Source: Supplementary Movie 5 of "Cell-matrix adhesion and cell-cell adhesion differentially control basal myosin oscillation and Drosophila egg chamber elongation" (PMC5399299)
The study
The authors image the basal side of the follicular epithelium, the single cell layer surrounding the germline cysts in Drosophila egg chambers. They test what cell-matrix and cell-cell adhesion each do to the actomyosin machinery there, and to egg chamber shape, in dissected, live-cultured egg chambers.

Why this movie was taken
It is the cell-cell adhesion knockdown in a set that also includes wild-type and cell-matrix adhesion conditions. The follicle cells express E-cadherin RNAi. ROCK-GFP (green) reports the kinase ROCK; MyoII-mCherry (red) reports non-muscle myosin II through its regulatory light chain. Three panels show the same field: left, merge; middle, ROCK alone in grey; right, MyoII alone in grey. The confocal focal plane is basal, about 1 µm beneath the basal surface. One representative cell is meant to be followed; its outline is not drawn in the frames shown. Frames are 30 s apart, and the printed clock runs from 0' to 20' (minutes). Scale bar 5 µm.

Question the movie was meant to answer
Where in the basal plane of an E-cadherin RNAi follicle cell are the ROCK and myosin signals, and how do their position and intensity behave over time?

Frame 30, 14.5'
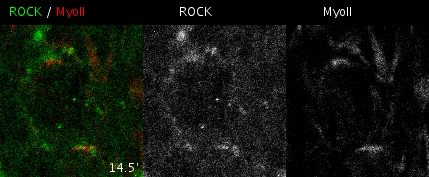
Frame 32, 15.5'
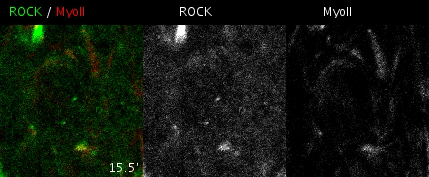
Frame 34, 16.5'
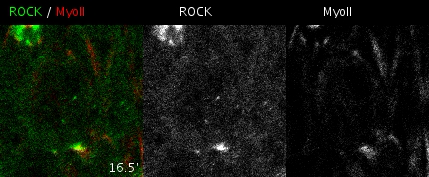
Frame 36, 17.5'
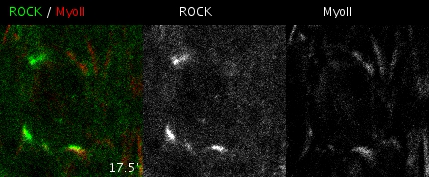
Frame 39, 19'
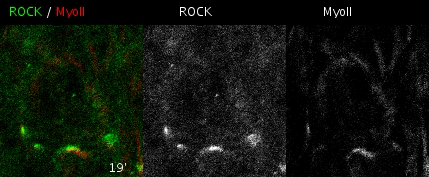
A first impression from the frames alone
A ROCK surge in the neighbour is followed by ROCK at the facing edge of the followed cell, as if activation crosses the border. Seen: the strongest ROCK surge in the movie occurs in the adjoining cell at 15-16.5'. At 17' a chain of ROCK runs from the waning surge to a new haze at the nearest shoulder of the followed cell. At 17.5' that haze is a bright bar while the surge is almost gone, and at 18' the bar breaks up with diffuse ROCK along the adjacent flank. The followed cell's edge here was quiet just before. Inference: a travelling excitable ROCK zone or a mechanical trigger (the neighbour contracts and stretches this edge) may pass between cells although E-cadherin is depleted. Coincidence between independently pulsing sites is a serious alternative with one event.

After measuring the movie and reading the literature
Neighbour's ROCK burst, then border flare: link unproven
In one E-cadherin-depleted fly egg-chamber cell, a strong burst of the contraction-promoting kinase ROCK outside the cell was followed within two minutes by ROCK at the nearest corner, but only one of two sustained bursts was followed this way and a far edge lit up at the same moment, so signalling across the border is not shown.

The tests that would decide this could not be run: one movie holds one followed cell, no membrane label, no perturbation, and no second E-cadherin RNAi ROCK movie. I also ran no implanted-signal control, so negative correlations here are weak.

What is seen: when E-cadherin is depleted, ROCK flares along the cell border. The strongest surge of the movie lies outside the followed cell's transferred outline, peaking at 16'; ROCK at the nearest shoulder peaks at 17.5', after an interrupted line of beads at 17'. Brightness and position are stable. The shoulder bar straddles the outline, so its owner is unresolved.

What is not shown is that the first caused the second. Only 1 of 2 sustained surges was followed within 2 min by a shoulder flare, and 1 of 3 shoulder-active episodes followed a sustained surge. The longest shoulder episode, 2'-6.5', had no surge before it in view. The lower-left edge, about 10 um from the surge against about 3 um for the shoulder, ignites in the same frame and peaks with it. The surge moves sideways. Across the movie, surge and shoulder correlate no better than time-shifted copies (r=0.30, p=0.40).

Several measurements go against plain coincidence. After the first surge the shoulder crept up over 3-4 min; counting a single borderline frame at 13' as a surge makes it 2 of 3. Nearby sites switch on together slightly more often than shuffled (p=0.09 and 0.03, uncorrected), and the lower-left edge follows the surge (p=0.05, one of eight sites). The bottom-right cluster also rises a little earlier, during the surge. A shared driver acting on several edges therefore remains open, as does a rare relay.

Other genotypes do not settle it because neighbours are mostly out of view.

The source paper describes ROCK and myosin moving to the junction, with stochastic actomyosin periods, after E-cadherin loss. Fig 4f stops at 9 min and Fig 4i at 15 min; Supp Fig 6c shows static border spots. None addresses relay. The nearest opened work shows ROCK flowing inward from junctions within one cell.

I judge, for this cell only, that separate border flares falling close in time are the most likely account (about 70%), a shared driver next, and relay about 10%. Mechanism is untested.

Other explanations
1. Cross-border activation, chemical or mechanical, about 10%. For: time order, 3 um proximity, bead trail at f35, slow shoulder rise after the first surge. Against: 1 of 2 sustained surges, synchronous remote edge, sideways surge motion, no whole-movie correlation. Neighbour contraction and stretching of this edge were not measured.

2. A shared driver (tension, Rho pulse or small z shift) acting on several edges, about 13%. For: shoulder, lower-left and bottom-left rise together at f35; bottom-right cluster rises slightly earlier, 17 -> 33 over f31-34; lower-left correlation p=0.05 uncorrected. Against: top-right edge stays near zero at f31-37 and field mean is flat.

3. Surge, trail and bar all in one cell's cortex, about 7%. For: no membrane label; bar straddles the outline. Against: the surge lies outside the outline at f33-35.

Drift, bleaching or saturation artefact: not supported.

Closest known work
PMC5865161 (opened, passages), nearest: ROCK starts at the basal junction and flows inward within a follicle cell as a wave, reported not to depend on cortical tension. Left as new, if real: passage between cells and under E-cadherin loss, which this movie does not establish.
PMC5399299 (source, opened): same movie; junctional redistribution and stochastic periods; no between-cell timing.
PMC7174421 (opened, passages): filopodia couple neighbouring basal cortexes, presumably via E-cadherin; mentions Myo-II phase waves along the egg chamber as future work; no ROCK relay.
PMC10659369 (opened, passages): excitable waves in nurse cells; discusses junction loss easing waves; different cells.
PMC11001887 (opened, passages): tissue-scale expansion waves in later stages; not border-crossing flares.
PMC4759631 (opened, passages): asynchronous premature basal oscillation; no neighbour-relay test in the passage read.
PMC4445457 (search abstract only): intercellular coupling of apical pulses; a lead.

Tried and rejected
Artefact checks for drift, bleaching, saturation: do not explain the events. Kymographs from surge to shoulder: no continuous front at 30 s sampling. Lag correlations with circular shifts: no surge-shoulder link; lower-left p=0.05 uncorrected, not pursued. Fresh-ignition detection. Shuffled tile onsets: weak excess, not specific to borders. Outline transfer by eye: cannot assign the bar. Contrast and tile variability in other movies: descriptive only. Not run: implanted-signal positive control, neighbour-contraction measurement, neighbour-pair test.

